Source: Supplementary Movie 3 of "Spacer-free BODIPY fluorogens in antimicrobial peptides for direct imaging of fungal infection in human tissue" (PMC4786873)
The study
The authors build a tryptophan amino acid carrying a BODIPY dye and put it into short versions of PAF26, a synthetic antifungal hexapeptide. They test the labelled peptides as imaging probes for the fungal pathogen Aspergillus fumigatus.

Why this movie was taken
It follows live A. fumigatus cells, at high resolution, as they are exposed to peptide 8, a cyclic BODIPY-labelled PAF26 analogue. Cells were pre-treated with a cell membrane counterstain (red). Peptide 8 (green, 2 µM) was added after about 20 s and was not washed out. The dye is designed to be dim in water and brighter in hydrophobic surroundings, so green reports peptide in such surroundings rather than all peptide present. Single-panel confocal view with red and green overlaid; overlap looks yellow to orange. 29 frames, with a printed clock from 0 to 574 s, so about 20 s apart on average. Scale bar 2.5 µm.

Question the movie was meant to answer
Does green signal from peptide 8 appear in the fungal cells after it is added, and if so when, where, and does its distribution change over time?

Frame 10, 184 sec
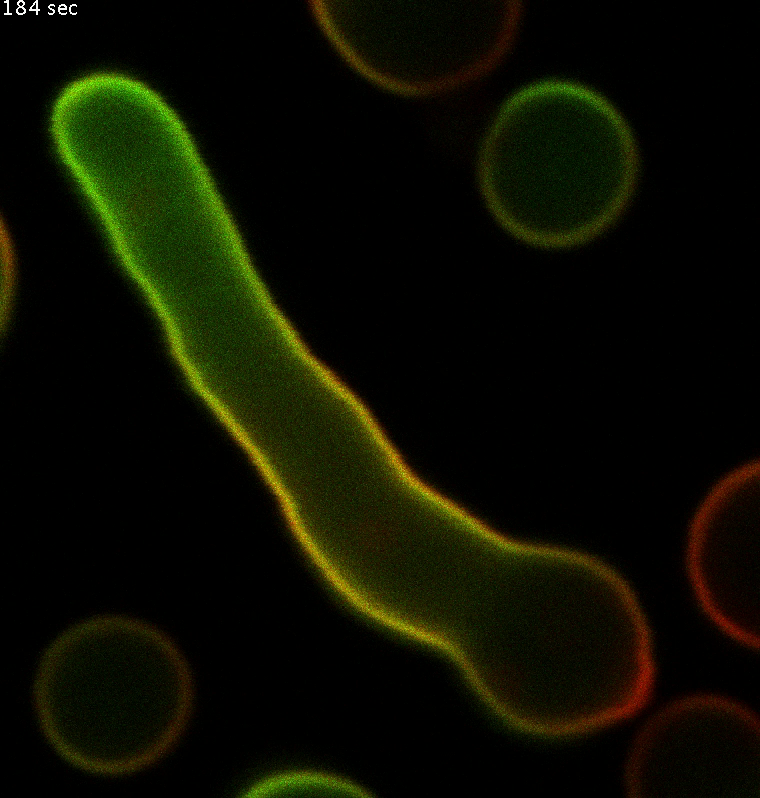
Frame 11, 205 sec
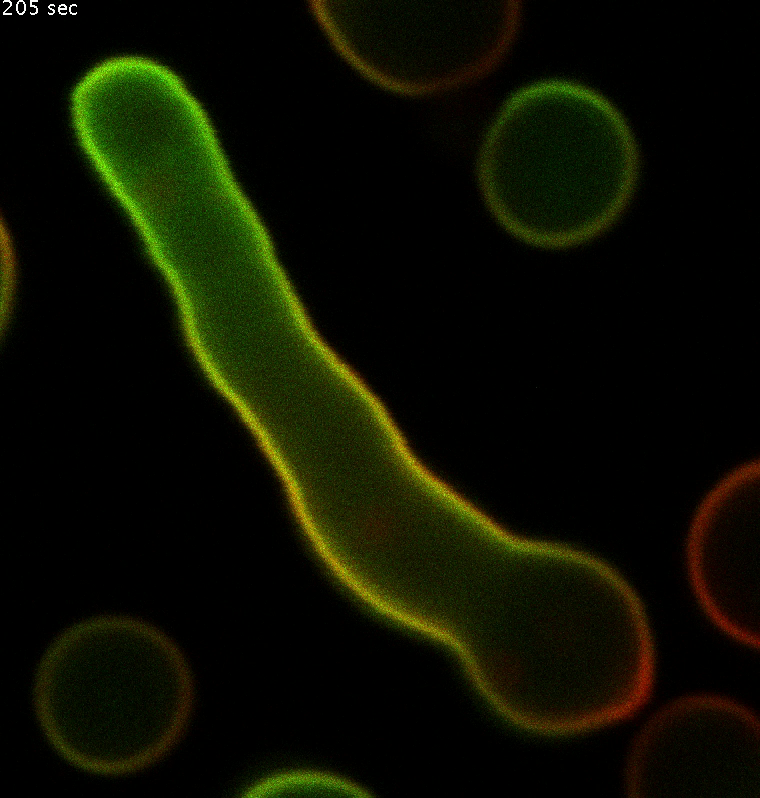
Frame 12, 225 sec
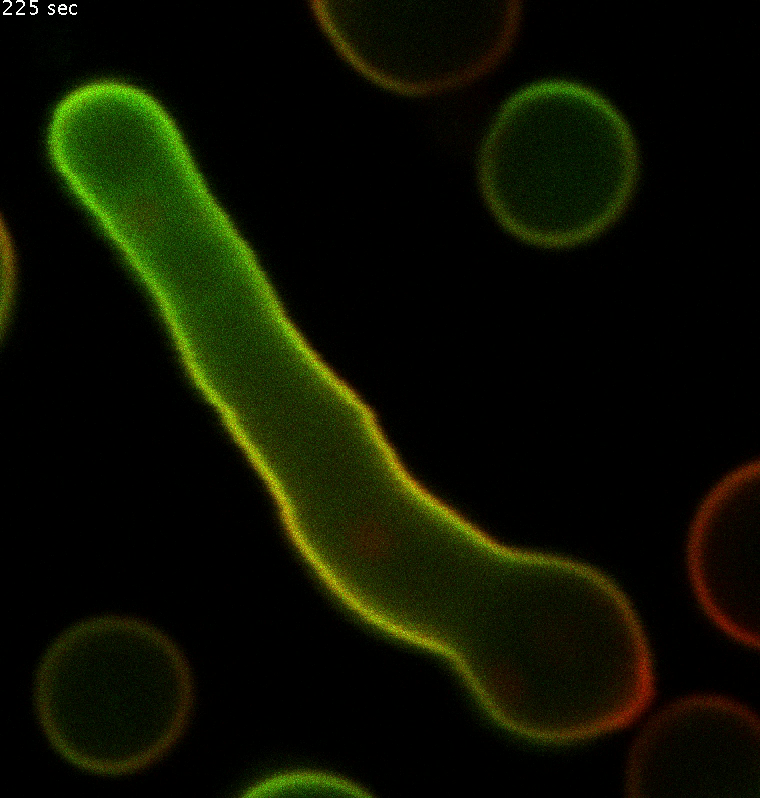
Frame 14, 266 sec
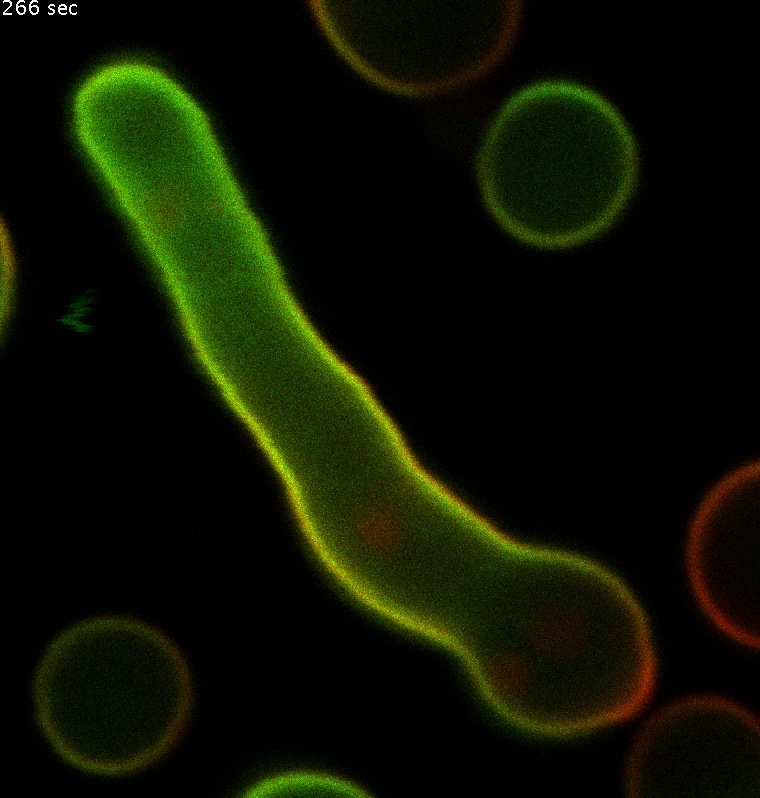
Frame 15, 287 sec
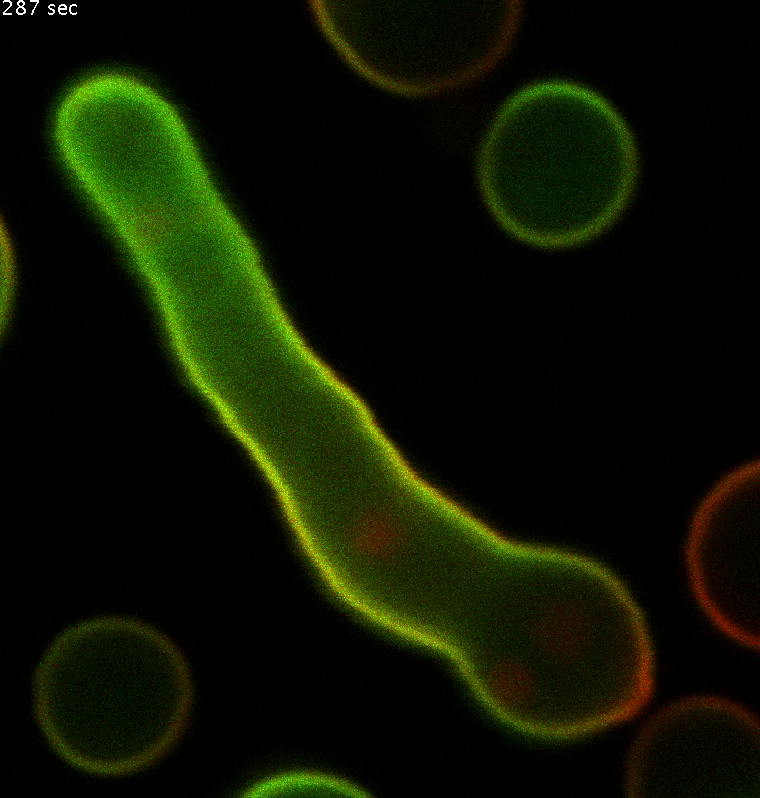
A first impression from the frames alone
The four main counterstain-filled, peptide-poor discs could be the germling's four nuclei, stained minutes before the cytoplasm. Frames show: faint patches from about 184-205 s become four prominent round bodies (two in the spore body, two spaced along the tube) that keep their places in the cell, while the surrounding cytoplasm stays low until 410 s. Established knowledge: Aspergillus conidia are typically uninucleate and nuclei divide and spread along the germ tube, so four is a natural count. Inference: if these are nuclei, counterstain leaks in early and binds there, making disc staining a sensitive early sign of barrier loss. If they are vacuoles, the dye arrived by endocytosis and the cell was still active. The two readings give opposite accounts of the same minutes.

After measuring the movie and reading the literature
Four dye-filled bodies: nuclei or vacuoles, undecided
In the one peptide-treated fungal germling filmed, four round bodies fill with membrane dye about four minutes before the surrounding cell floods with it; the movie cannot tell whether they are vacuoles or nuclei, because it has no marker for either.

The deciding experiments are absent: this movie has no nuclear marker, no vacuole marker and no counterstain-only control. The identity of the bodies is therefore untested.

What is seen is solid, in one germling. Four of four named red bodies emerge together at about 164-184 s and brighten until 389 s. At 410 s the cytoplasm jumps in red and the bodies lose contrast. A fifth small body comes and goes, so four is not exact, and low peptide signal is clear in only two of four.

I then tested the two readings on all four discs. Vacuoles marked by a styryl-type membrane dye should show a bright rim: none of four does. Swelling, expected of vacuoles in peptide-treated cells, is clear in one of four: the basal disc grows from 37 to 60 pixels, while the others change little or scatter. Both results weaken the vacuole reading I had favoured. In its support, the basal disc later loses about half its red while the cytoplasm around it is bright, and by the end it is one of many similar bodies dark in both colours.

Nuclei remain possible. Four is in line with published counts for short germ tubes, and one of two ungerminated spores measured gains a single late disc. Against nuclei stand the swelling and emptying of the basal disc and the transient fifth body.

The nearest paper tips the balance slightly. In the same species, labelled PAF26 gathered in spherical vacuoles that grew and brightened without overlapping H1-GFP nuclei, then spread to the cytosol. There the cargo was peptide and the timing slower. In Candida, another peptide drives FM4-64 into round presumed prevacuolar compartments.

I put vacuolar compartments at about 50%, nuclei at about 38%, and other bodies or artefact at the rest. The source paper reports internal accumulation of peptide but not these discs; Fig. 3d shows faint red patches at 3 min, then skips to 10 min. The other two movies cannot test it. What is left as new is modest: in one cell, a counterstain of unknown identity fills bodies minutes before the cytoplasm. Whether peptide causes this is also untested.

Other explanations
Nuclei stained by early-leaking dye, about 38%. For: 0 of 4 rims, 3 of 4 with little growth; fixed spaced positions and near-simultaneous onset; four is plausible (mean 2-3 nuclei before the germ tube, 7-8 in 30-35 um tubes); one disc in 1 of 2 ungerminated spores; nuclear breakdown after PAF26 could explain late loss. Against: D1 swells about 1.6-fold in diameter by 389 s; D1 loses half its red while dye is plentiful; a fifth transient body; a membrane dye in a leaky cell should first mark ER and nuclear envelope (established knowledge).
Other lipid, autophagic or ER-derived bodies, about 10%: even fill fits, but green, which brightens in hydrophobic surroundings, is low in D1 and D4.
Optical or display artefact, about 2%: against, four separate bodies over 10 frames in difference images and none in the bottom-left spore.
Cutting across these, ordinary counterstain uptake without peptide is not excluded: no such control is supplied.

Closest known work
PMC3549957 (opened), nearest: labelled PAF26 in A. fumigatus H1-GFP germlings. Same: species, peptide family, round bodies that brighten and enlarge, later whole-cell staining. Differs: cargo is peptide, slower, nuclei excluded there by marker.
PMC9599520 (opened): FM4-64 leaves the membrane of Candida albicans for round presumed prevacuolar compartments, or disperses, under peptide TB_KKG6K. Differs: species, peptide, no fill-then-flood sequence in one cell.
PMC7825634 (opened): nuclear counts in A. fumigatus germlings.
PMC7345704 (opened): olorofim enlarges vacuoles; FM4-64 stayed at the periphery of treated hyphae.
Left as new: in one germling, the counterstain rather than the peptide fills bodies minutes before it floods the cytoplasm.

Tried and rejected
A free disc-edge fit drifted to the membrane for D1, D2 and D4; replaced by registration and subtraction and by ring profiles for all four. My earlier figure of about 80 px for the late D1 body was too large because rings ran into the membrane; an axial profile at 553 s gives roughly 70 px (half-height read by eye). A first spore measurement was mis-centred and repeated. Bleaching as the cause of D1 dimming was rejected because cytoplasm brightens. Searches for nuclear staining by FM4-64 in dying fungi gave no direct report. My first report put vacuoles at 60%; the four-disc rim and growth test lowered this.

